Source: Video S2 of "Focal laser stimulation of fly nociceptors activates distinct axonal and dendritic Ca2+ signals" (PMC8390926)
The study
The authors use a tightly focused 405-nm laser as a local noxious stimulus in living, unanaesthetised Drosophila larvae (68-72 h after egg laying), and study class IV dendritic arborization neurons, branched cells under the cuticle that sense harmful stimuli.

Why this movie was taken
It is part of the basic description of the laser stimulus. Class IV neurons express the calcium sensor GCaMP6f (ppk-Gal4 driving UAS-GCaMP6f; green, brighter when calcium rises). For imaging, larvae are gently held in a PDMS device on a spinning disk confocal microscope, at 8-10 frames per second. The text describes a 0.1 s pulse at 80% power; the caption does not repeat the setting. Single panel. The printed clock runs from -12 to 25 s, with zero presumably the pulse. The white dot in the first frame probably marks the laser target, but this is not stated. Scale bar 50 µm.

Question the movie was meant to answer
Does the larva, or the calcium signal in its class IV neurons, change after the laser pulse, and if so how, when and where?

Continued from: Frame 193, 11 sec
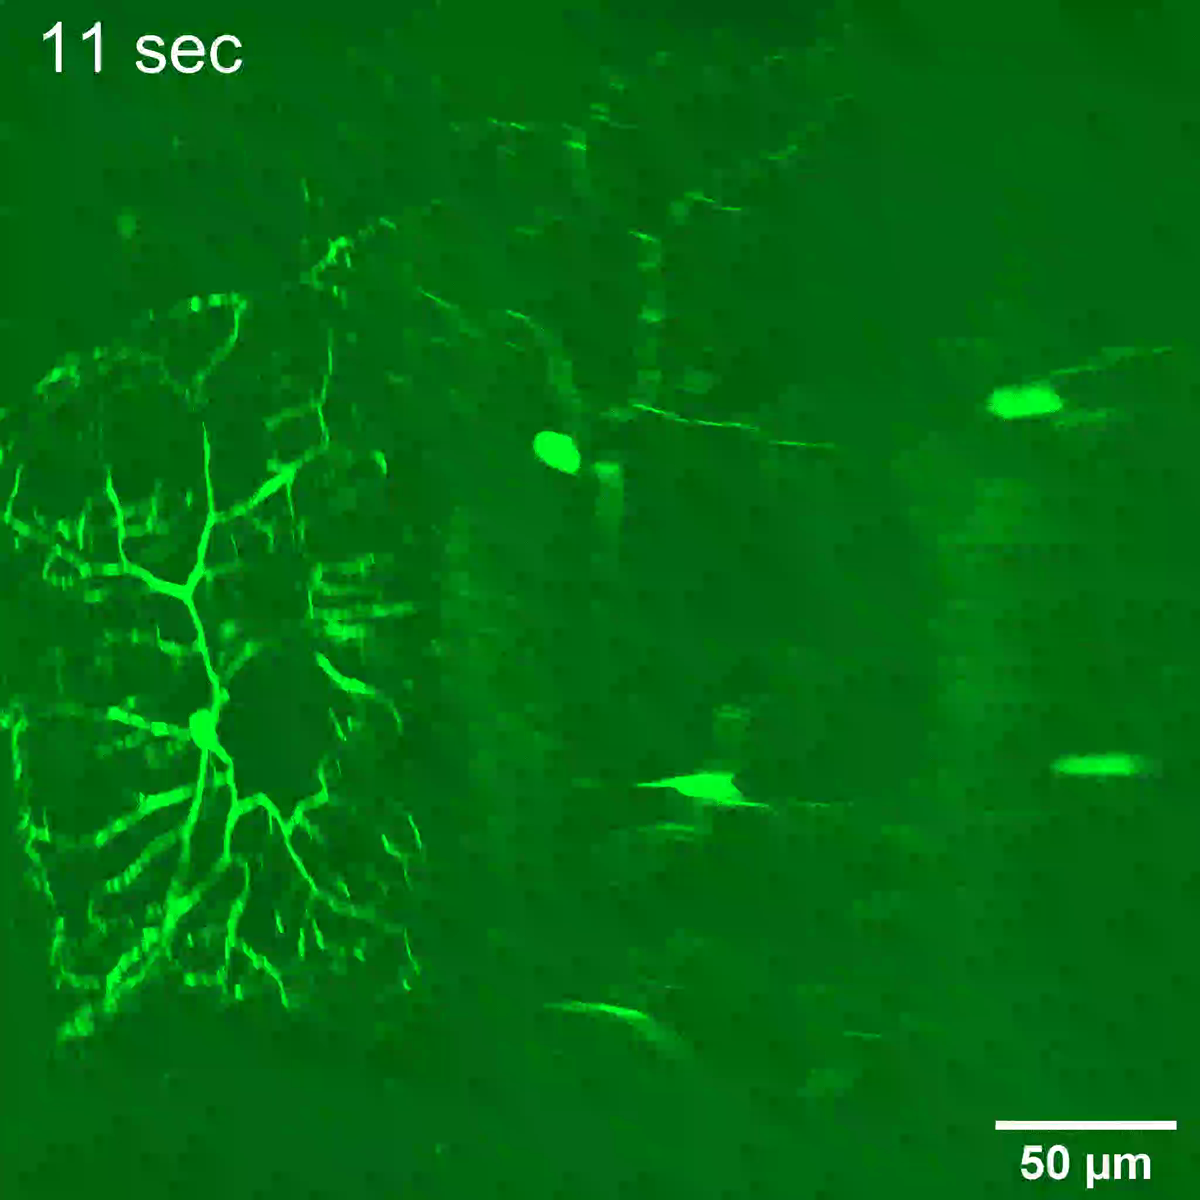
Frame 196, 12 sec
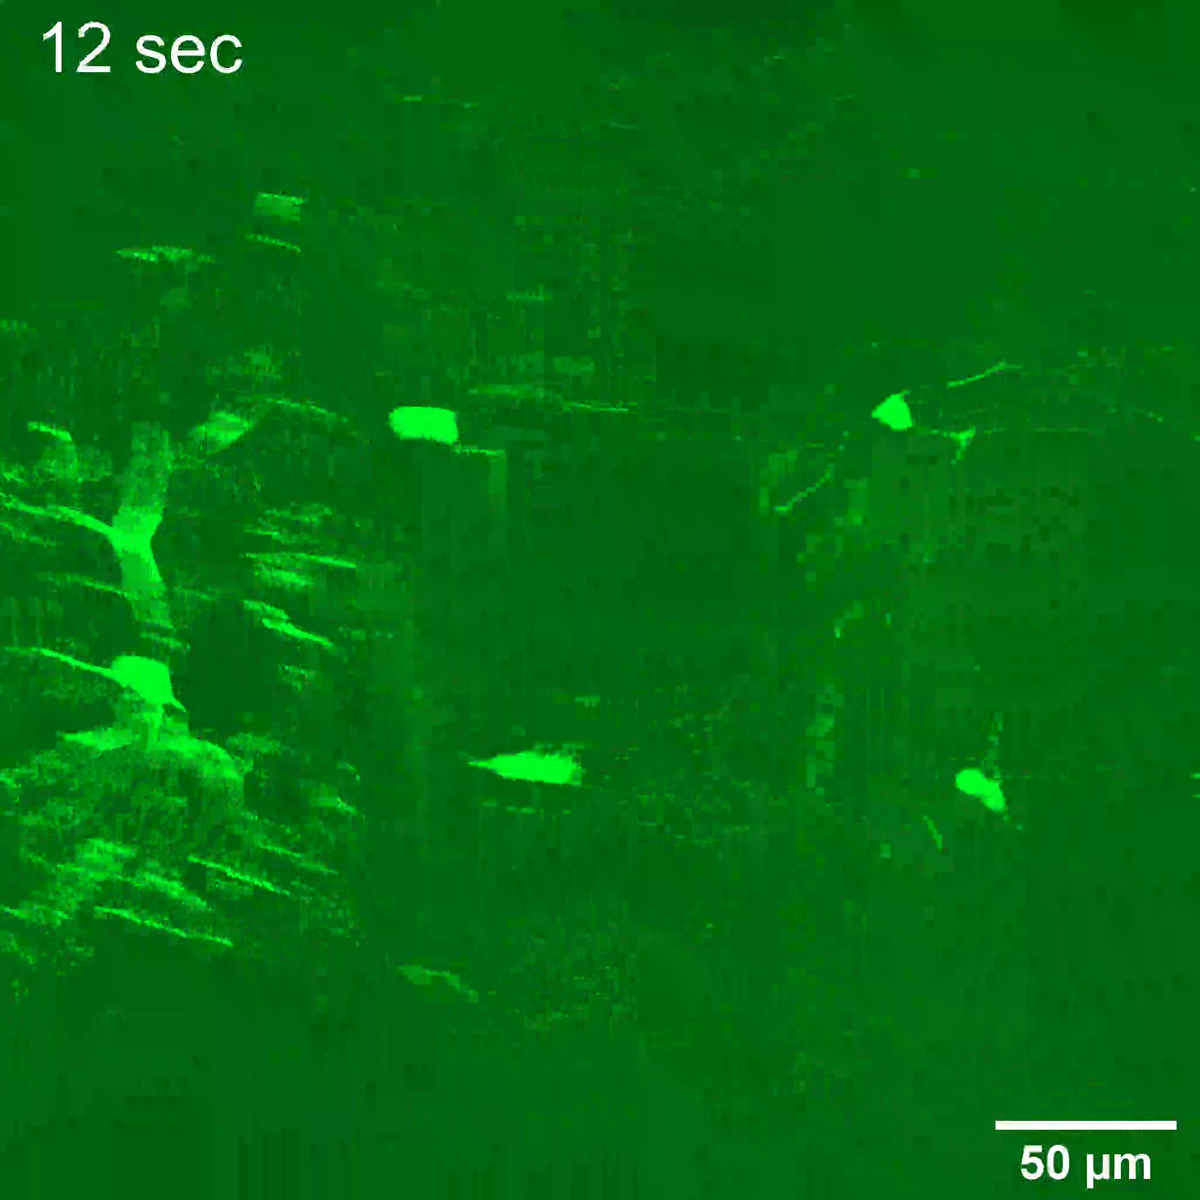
The larva's second contraction now travels through the body wall toward the close pair's side, which is the clearest evidence yet for a muscle wave. Across the bands, the two somata beyond the far cells start fastest, at about 20 µm per frame, then nearly stop. Meanwhile the far neurons keep moving at 10-17 µm per frame, and the targeted neuron speeds up from about 3 to 10 µm. Spacing behind the far cells first shortens by 5-7%, then rebounds to or beyond its starting length, while spacing between them and the target falls by about 15-21%. Shortening followed by release, handed from one region to the next, suits segmental muscles contracting and relaxing in sequence, as in crawling, better than one local pull. Head-tail direction is unknown, so forward and backward waves cannot be separated.

GCaMP6f remains bright in the targeted soma and trunks. Motion now smears this arbor while the stopped somata sharpen, so neither change reports calcium, and the neighbours show no convincing rise.

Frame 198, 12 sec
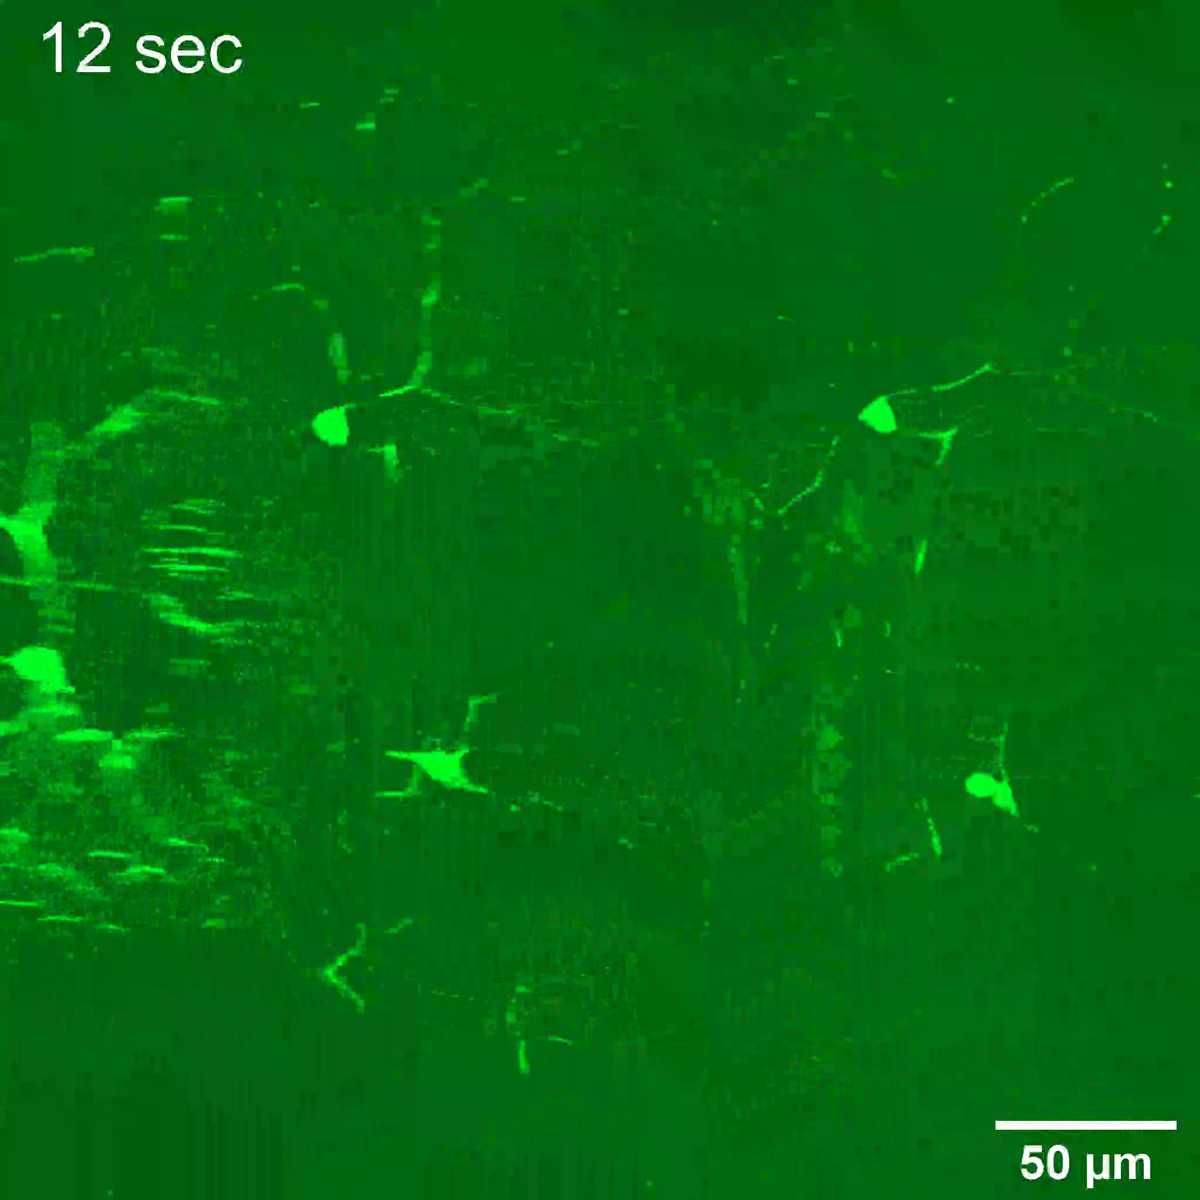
The larva's second contraction repeats the sequence of the first: the body wall behind lets out while tissue toward the close pair's side is still carried forward. The targeted neuron moves about 29 µm that way at a nearly constant 14-15 µm per frame. The far neurons match its first step but slow to about 10 µm in the second, so spacing between them and the target first holds, then lengthens by about 2-4%. The two somata behind them shift only 1-4 µm, and that spacing grows by about 17-24%. Release that begins behind and then reaches the next region, now seen in two contractions, favours a rhythmic crawling-like muscle wave, although passive tissue held back by the device could contribute to the stretch.

As they slow, the far neurons regain compact somata and visible dendrites, so less motion blur explains their change without calcium entry, even under this large stretch. GCaMP6f stays bright in the targeted soma and trunks at 12 s, but smearing and the approaching field edge prevent judging recovery.

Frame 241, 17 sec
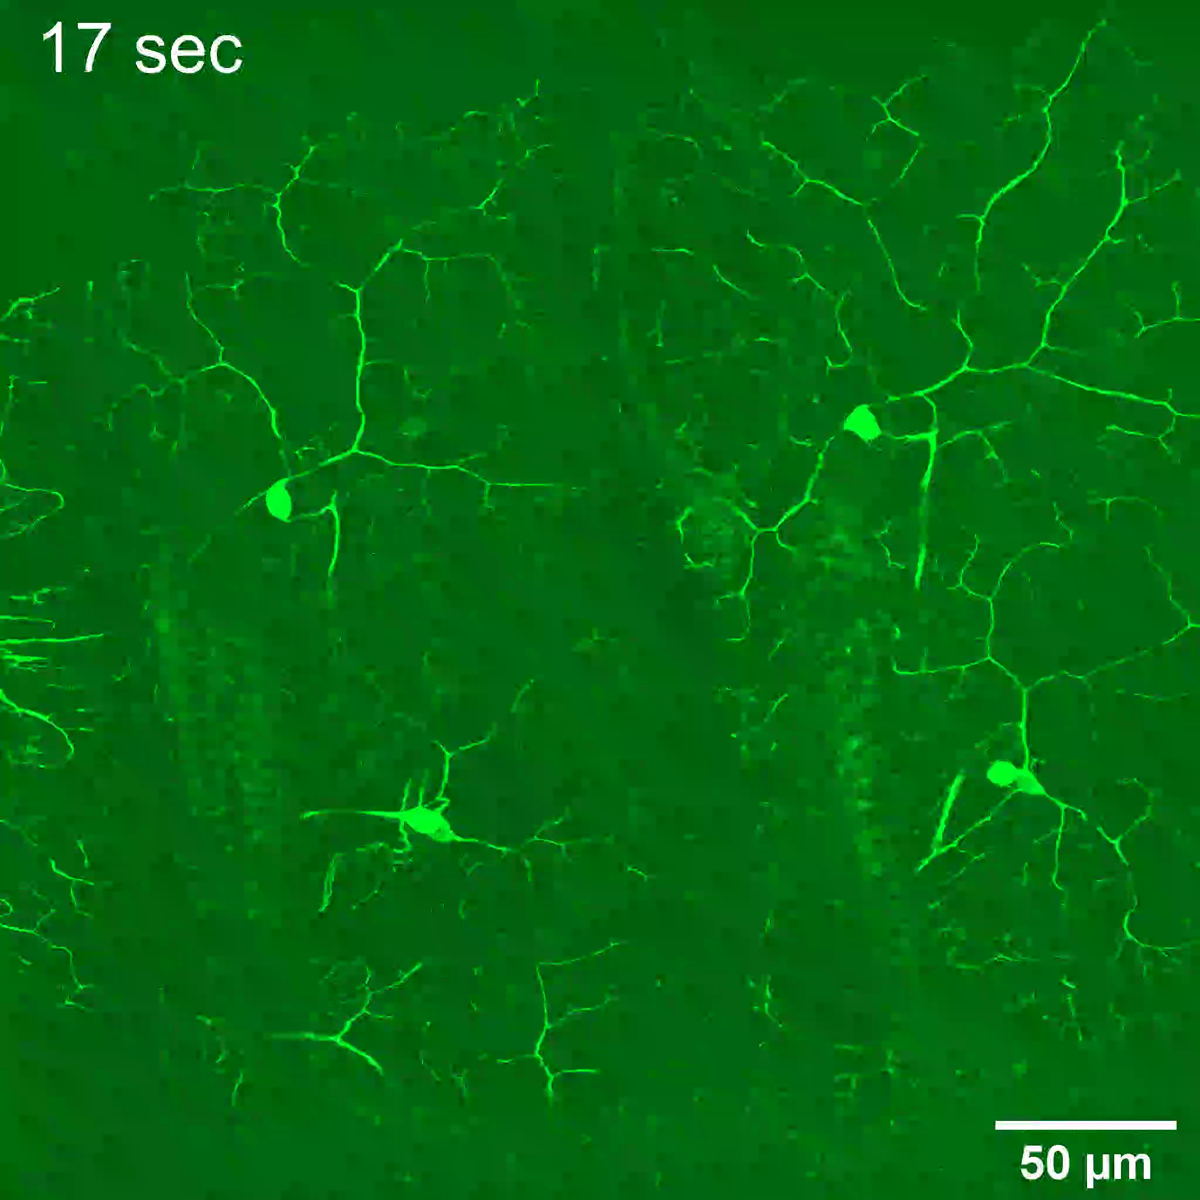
The larva's second contraction gives way to a slow, decelerating creep, and then the body wall settles. Within the first second the targeted soma leaves view, and the two far neurons change from fast movement across the bands to sliding mostly along them. They travel about 25 and 15 µm in all and nearly stop by 15 s, while the somata behind them shift only about 5 µm. Spacing there grows by another 6-7%, with shear. A similar creep followed the first contraction, so muscle tone or viscoelastic recoil probably resets the body wall after each. No third contraction has appeared by 17 s, so "rhythmic" rests on just two cycles.

The far neurons and those behind them show sharp, extensive dendrites once still, without a convincing rise in somatic GCaMP6f. Only peripheral twigs, probably the targeted neuron's, remain visible. After the tissue stills at 15 s they keep dimming, by about a seventh over three seconds, while the adjacent far neuron's dendrites lose only about 4%. Calcium in the targeted neuron is therefore probably still falling slowly, though a small focus change at the field edge could contribute.

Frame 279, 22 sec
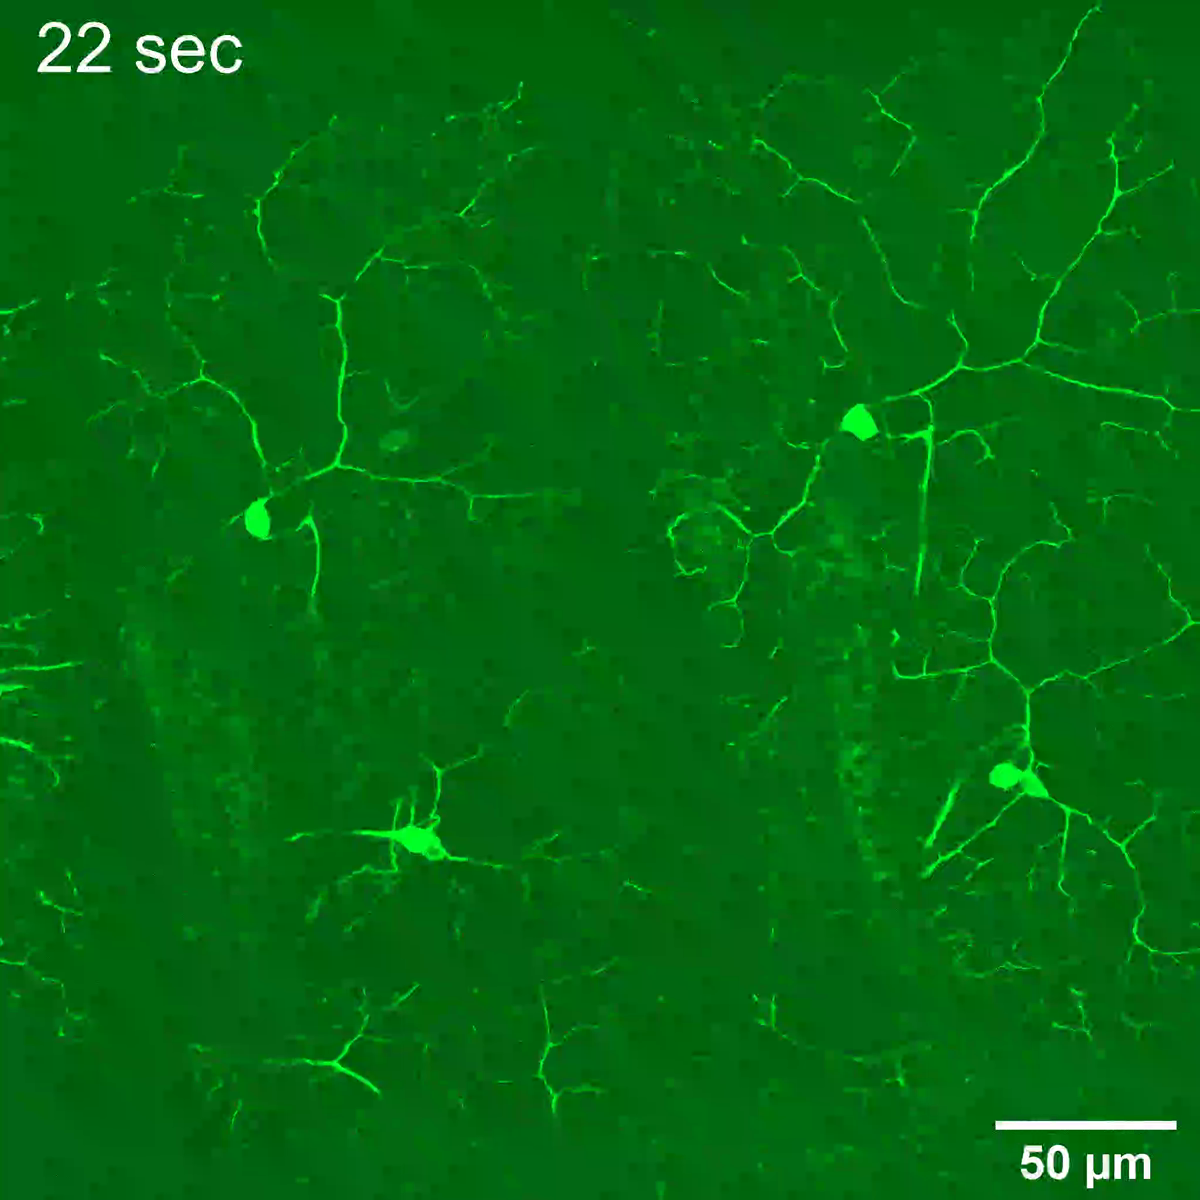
The larva stays almost still for about four seconds, so the reset after the second contraction ends in a real pause. In roughly the last second, something outside the view starts pulling again. The two far neurons shift about 8 and 6 µm, toward the targeted cell's side and along the bands, while the somata behind them move less than 1 µm. Body wall between them stretches by about 2-4%. The second contraction began with shortening in that region, so this is not yet the same wave sequence; a muscle contracting beyond the view, or shifting tone, is more likely.

The far neurons and those behind them show no convincing GCaMP6f rise during the pause or the pull. Peripheral processes, probably the targeted neuron's, stay lit but keep dimming, by about a sixth during the pause, before the tissue moves; a looping twig also breaks up. Dendrites of the resting neurons lose only about 3-4% over the same time, so slow calcium clearance in the targeted cell explains this better than bleaching or a general loss of focus. The soma remains out of view.

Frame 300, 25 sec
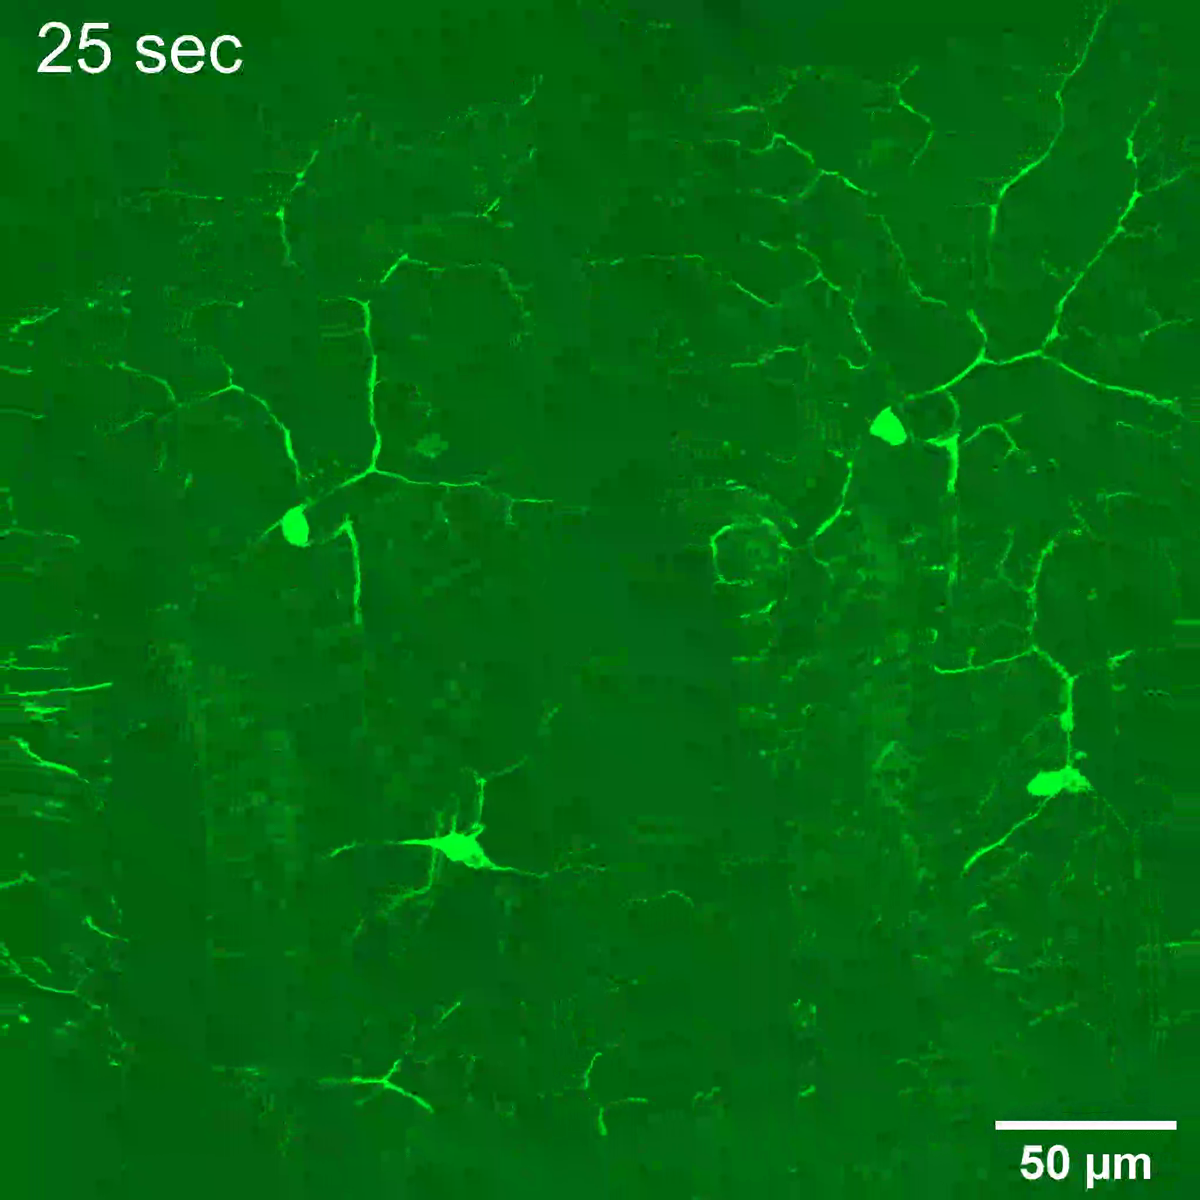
The larva's body wall goes quiet again, then starts to shift in a way that may precede a third contraction. The previous pull stops after about 2 µm of further sliding along the bands. From about 24 s, the somata behind the far neurons are drawn away from the targeted cell's side by about 8-12 µm. The far neurons lag briefly, then follow by about 10-12 µm, leaving spacing within about 2% of its start. Muscle contracting beyond that end probably tugs the patch. Both earlier contractions followed shared shifts of similar size in this direction, but the movie ends before another can be confirmed.

The non-targeted somata show no convincing GCaMP6f rise; their fading twigs and elongated cell bodies fit motion and defocus. Peripheral processes, probably the targeted neuron's, are still lit as they are carried inward, but they are thinner and dimmer than at 13 s, which fits the slow fall in calcium. Whether they have reached rest cannot be judged at the field edge, and the soma stays out of view. The calcium response thus appears confined to the targeted cell among those seen, while movement involves much more of the body wall.

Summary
Class IV neurons spread dendrites beneath the cuticle and, in other work, signal harm to nerve-cord circuits that drive escape. From -12 s until the pulse the cells showed steady GCaMP6f, while the body wall shifted by only a few micrometres.

A flash filling one frame, about 0.4 s after clock zero, marks the pulse. About 0.1 s later calcium had already risen across the arbor of the targeted neuron, and within about 0.4 s its signal had more than doubled, from trunks to fine twigs, probably through spreading depolarization and voltage-gated calcium entry. It plateaued to about 3 s, then fell slowly: the rise was about a quarter smaller by 11 s. The soma left view at about 13 s, and the cell's remaining twigs kept dimming.

The body wall shortened within about 0.5 s of the flash and was then stretched and sheared. Two strong contractions followed, at about 6-7 s and 11-13 s. In each, shortening and then release passed between regions, as in a crawling-like muscle wave. Slow creep followed each, then near-stillness from about 17 to 21 s and small shifts to 25 s. Neighbouring somata, though dragged and stretched, showed no convincing calcium rise.

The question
Mostly answered. Calcium rises clearly after the pulse, in the first usable frame and across the whole targeted arbor, and seems confined to that cell among those visible. The frames just before and after the flash show this best, and 11 s shows it persisting. In two companion movies apparently of one cell, a pulse on a dendrite lights the whole arbor, but one beside the dendrites does not, so the flash alone does not create the signal. The larva also moves far more than at baseline, within about 0.25 s of the flash and especially at 6-7 and 11-13 s.

Calcium is clear when the tissue has moved only about 1 µm, but the flash hides the exact onsets. The movie does not show that this neuron caused the movement: direct light or heat effects and spontaneous crawling effort remain possible in one restrained larva. Saturation, blur and the soma's exit hide the response size and full recovery.

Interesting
1. Calcium outlasts the brief stimulus by more than 10 s yet declines slowly. In Video S1, where the stimulated cell stays in view, about a third of the rise remains at 25 s. Continued firing, slow clearance or membrane damage could explain this. I am fairly sure of the persistence and slow fall, not the cause. Record spikes alongside unsaturated, motion-corrected GCaMP6f, then give repeat pulses and a membrane-impermeant dye to test recovery and leakage.

2. Neighbours stay quiet while their tissue changes length by up to about a fifth to a quarter. Class IV cells may be tuned to ignore the strains of locomotion, so that nociception stays local. Confidence is moderate, because blur could hide small signals. Stretch the body wall by known amounts with a calcium-insensitive reference marker, and compare with harsh poking.

3. Contractions about 6 s apart look like travelling waves, which suggests attempted crawling rather than rolling. Elsewhere, modest class IV firing is enough to evoke fast crawling without rolling (PMC4786431), while free third-instar strides take about 1 s (PMC9199175), so restraint may slow the rhythm here. Confidence is moderate for waves but low for rhythm or behaviour, given two cycles and an unknown head-tail axis. Image muscle calcium across several marked segments, with sham pulses and silenced class IV neurons.

